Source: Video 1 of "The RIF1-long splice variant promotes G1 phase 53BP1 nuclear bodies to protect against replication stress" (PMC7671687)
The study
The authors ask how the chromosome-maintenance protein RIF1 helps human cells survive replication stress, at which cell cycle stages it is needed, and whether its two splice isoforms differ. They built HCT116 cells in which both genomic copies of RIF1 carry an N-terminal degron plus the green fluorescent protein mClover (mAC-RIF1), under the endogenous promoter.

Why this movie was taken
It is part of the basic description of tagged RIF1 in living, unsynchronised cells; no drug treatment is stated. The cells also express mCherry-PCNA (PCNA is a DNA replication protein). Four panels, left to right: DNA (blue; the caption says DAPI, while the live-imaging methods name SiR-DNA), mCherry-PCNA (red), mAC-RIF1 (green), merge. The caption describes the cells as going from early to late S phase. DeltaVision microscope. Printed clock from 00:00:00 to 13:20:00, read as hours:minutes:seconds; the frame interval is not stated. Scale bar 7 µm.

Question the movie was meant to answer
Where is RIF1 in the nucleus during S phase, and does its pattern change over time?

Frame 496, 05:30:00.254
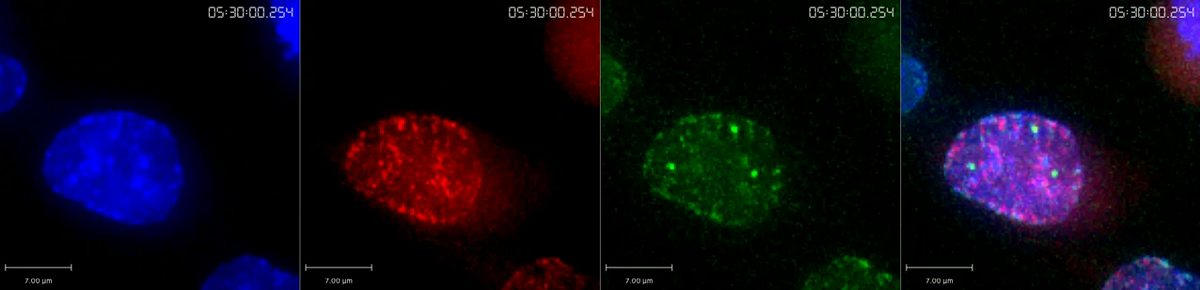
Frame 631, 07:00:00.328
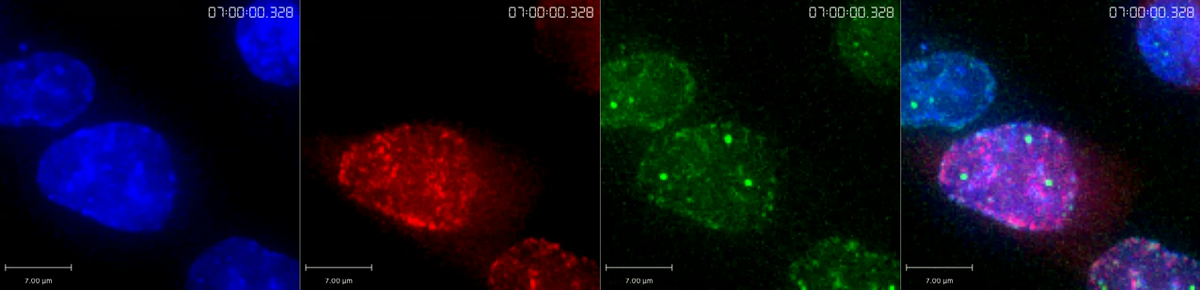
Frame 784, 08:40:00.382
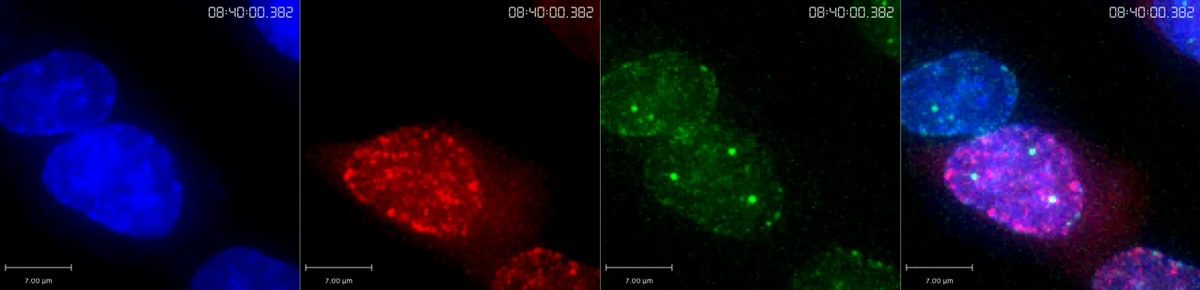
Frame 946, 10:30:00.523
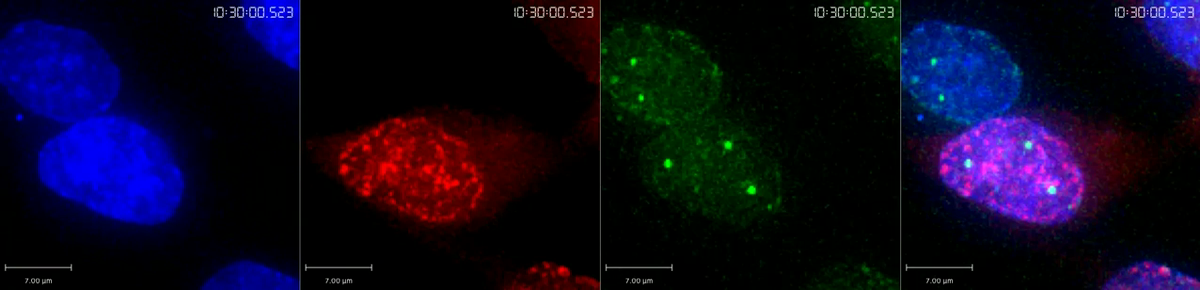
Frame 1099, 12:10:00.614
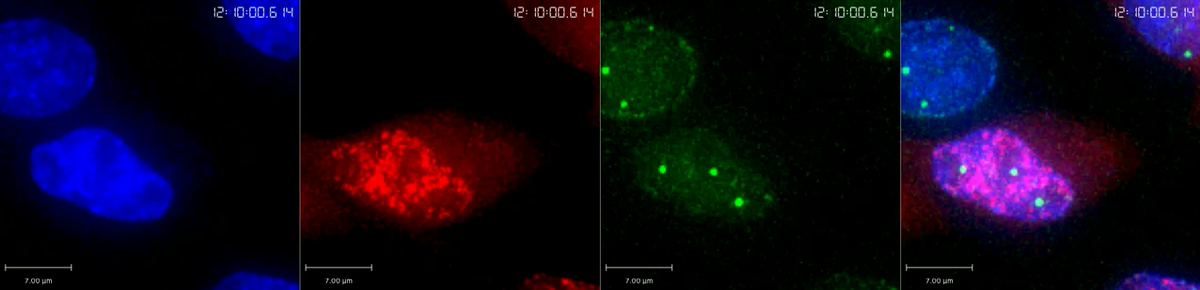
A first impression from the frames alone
Rim RIF1 fades in the replicating nucleus but stays in the neighbour under the same light. Seen: the central nucleus has many RIF1 rim granules around 03:00 to 05:30, fewer by 08:40 and almost none by 13:20. PCNA foci occupy the rim over much of that time. The touching upper-left nucleus, in the same images, still shows a granular RIF1 rim from about 09:50 to 12:10. Inference: the neighbour serves as an internal control that argues against bleaching or display scaling as the sole cause, and favours loss of RIF1 from lamina-associated domains as they replicate. Known: RIF1 marks late-replicating domains that overlap lamina-associated chromatin. The neighbour cannot be staged, and its focal plane may differ.

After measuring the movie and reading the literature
RIF1 dots fade as nuclei copy their DNA
In one movie, small dots of the replication-timing protein RIF1 fade over several hours from the edge of two of two nuclei that are copying their DNA, while one touching nucleus of unknown cell-cycle stage keeps most of its dots under the same light.

RIF1 holds back late-replicating DNA, much of it against the nuclear envelope, and could be expected to leave as that DNA is copied. Two tests the interpretation needs come first. The neighbour cannot be staged, because it shows no PCNA marker. And within the decline itself (5.5-11 h), the test of whether RIF1 leads PCNA along the rim was not significant (0.114; 11% of shifted controls did as well), while DNA signal showed as much lag. Local replication as the cause is therefore unproven.

The observation itself holds. In the central nucleus rim granules fall from 8.2 per 100 pixels of rim (4.5-5.8 h) to 2.3 (12-13.3 h) with an unchanged nuclear median. From 6-8 h to 11.5-13.3 h the count falls to 0.34; a second, cropped replicating nucleus falls to 0.50; the neighbour keeps 0.75, and 0.94 of its rim texture. That is 2 of 2 replicating nuclei against 1 neighbour, in one movie. Large RIF1 foci barely change, 122 to 115, which argues against bleaching. PCNA rim granules are most contrasted while RIF1 fades, which argues against defocus, although the nucleus shrinks and its edge softens. Video 2 cannot show the loss; its late-S/G2 nucleus generally has fewer rim granules than a PCNA-granular neighbour, but the counts overlap.

The loss is not peculiar to the rim: interior granules also halve. Over 3-11 h, RIF1-rich rim segments of the central nucleus tend to become PCNA-rich about an hour later, whichever way the rim is aligned, and DNA signal shows no such lag over that window; the cropped nucleus leans the same way, and PCNA-rich rim bins lose more RIF1 (0.39) than PCNA-poor ones (0.58). But PCNA-poor bins lose it too, the effect weakens without one persistent granule, and order scatters. A nucleus-wide release in later S phase is a serious rival.

The source paper, in the passages read and in Figure 1 and its supplement, says only that intense foci accumulate through S and G2. In flies, Rif1 leaves satellites before PCNA arrives; a later paper says mammalian Rif1 is gone once underlying replication is detected, its primary source being unavailable. A live HeLa study instead reports a constant pattern.

I judge this a probably real, largely expected event. What is left as new is the live view in two human nuclei and the conflict with the HeLa report. Staged cells in z-stacks with labelled lamin would settle the cause.

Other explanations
1) Nucleus-wide, kinase-driven release in later S, not triggered locally, about 35%: fits parallel interior loss, loss in PCNA-poor bins, and the null lead-lag result within the decline. 2) Focus or shape change as main cause, about 12%: the central nucleus shrinks about 30% in area, indents, its DNA edge softens about 20%, and rim DNA texture shows a lag like PCNA's in 5.5-11 h; against it, PCNA rim granules are most contrasted during the loss and the second nucleus, with a different shape history, declines too. 3) Bleaching or display scaling, about 5%: the three large foci and nuclear median stay stable and the neighbour keeps 0.94 of its rim texture. A global green change near 0-1.5 h makes the early build-up unreliable. 4) Light or SiR-DNA stress, about 10% contribution: S phase lasts over 13 h, DNA-dye signal doubles, late PCNA pattern is unusual. 5) The neighbour as cell-cycle control fails: its red median is zero, so it shows no usable PCNA marker and may be G1, early S or another stage. It is a fair light control only.

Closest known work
Nearest in kind: PMC5963817 (opened passages), live fly embryos with Rif1-GFP and mCherry-PCNA: Rif1 leaves satellite DNA just before PCNA arrives, without overlap; it cites fixed mammalian cells in which Rif1 does not colocalise with labelled nucleotides. PMC9245680 (opened passages): hub dispersal in flies; says mammalian ChIP-seq and microscopy show Rif1 absent once underlying replication is detected. Its mammalian source, Cornacchia 2012 (PMC3442270), and Yamazaki 2012 (PMC3442267) could not be opened, so that prior is second-hand. Nearest in design: PMC11311332 (opened), live HeLa RIF1-EGFP with mCherry-PCNA: RIF1 at the periphery and around nucleoli, pattern constant from G1 through G2; these movies differ. PMC4724237 (opened passages): mouse ES cells, Rif1 on late domains overlapping LADs and enriched at the periphery; no live loss found. PMC8131703 (opened passages): states RIF1 removal in late S with rising CDK activity. PMC5331243 (opened passages): nothing on this found. Left as new: only the live view of fading granules in human cells, in two nuclei, and the disagreement with the HeLa report.

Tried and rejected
Tracking three bright foci as rotation marks failed, so the rim kymograph was aligned by its own pattern. Spot-level PCNA at RIF1 granules is mixed and weak. The edge metric in a check was useless and was replaced in a check. The claim that rim loss follows local PCNA arrival was narrowed: within 5.5-11 h the lead-lag test failed. Early rise of rim RIF1 rejected because all cells' green level shifts near 1.3 h. Not possible here: staging the neighbour, z-stacks, lamin label, whole-rim test of the cropped nucleus, more cells.

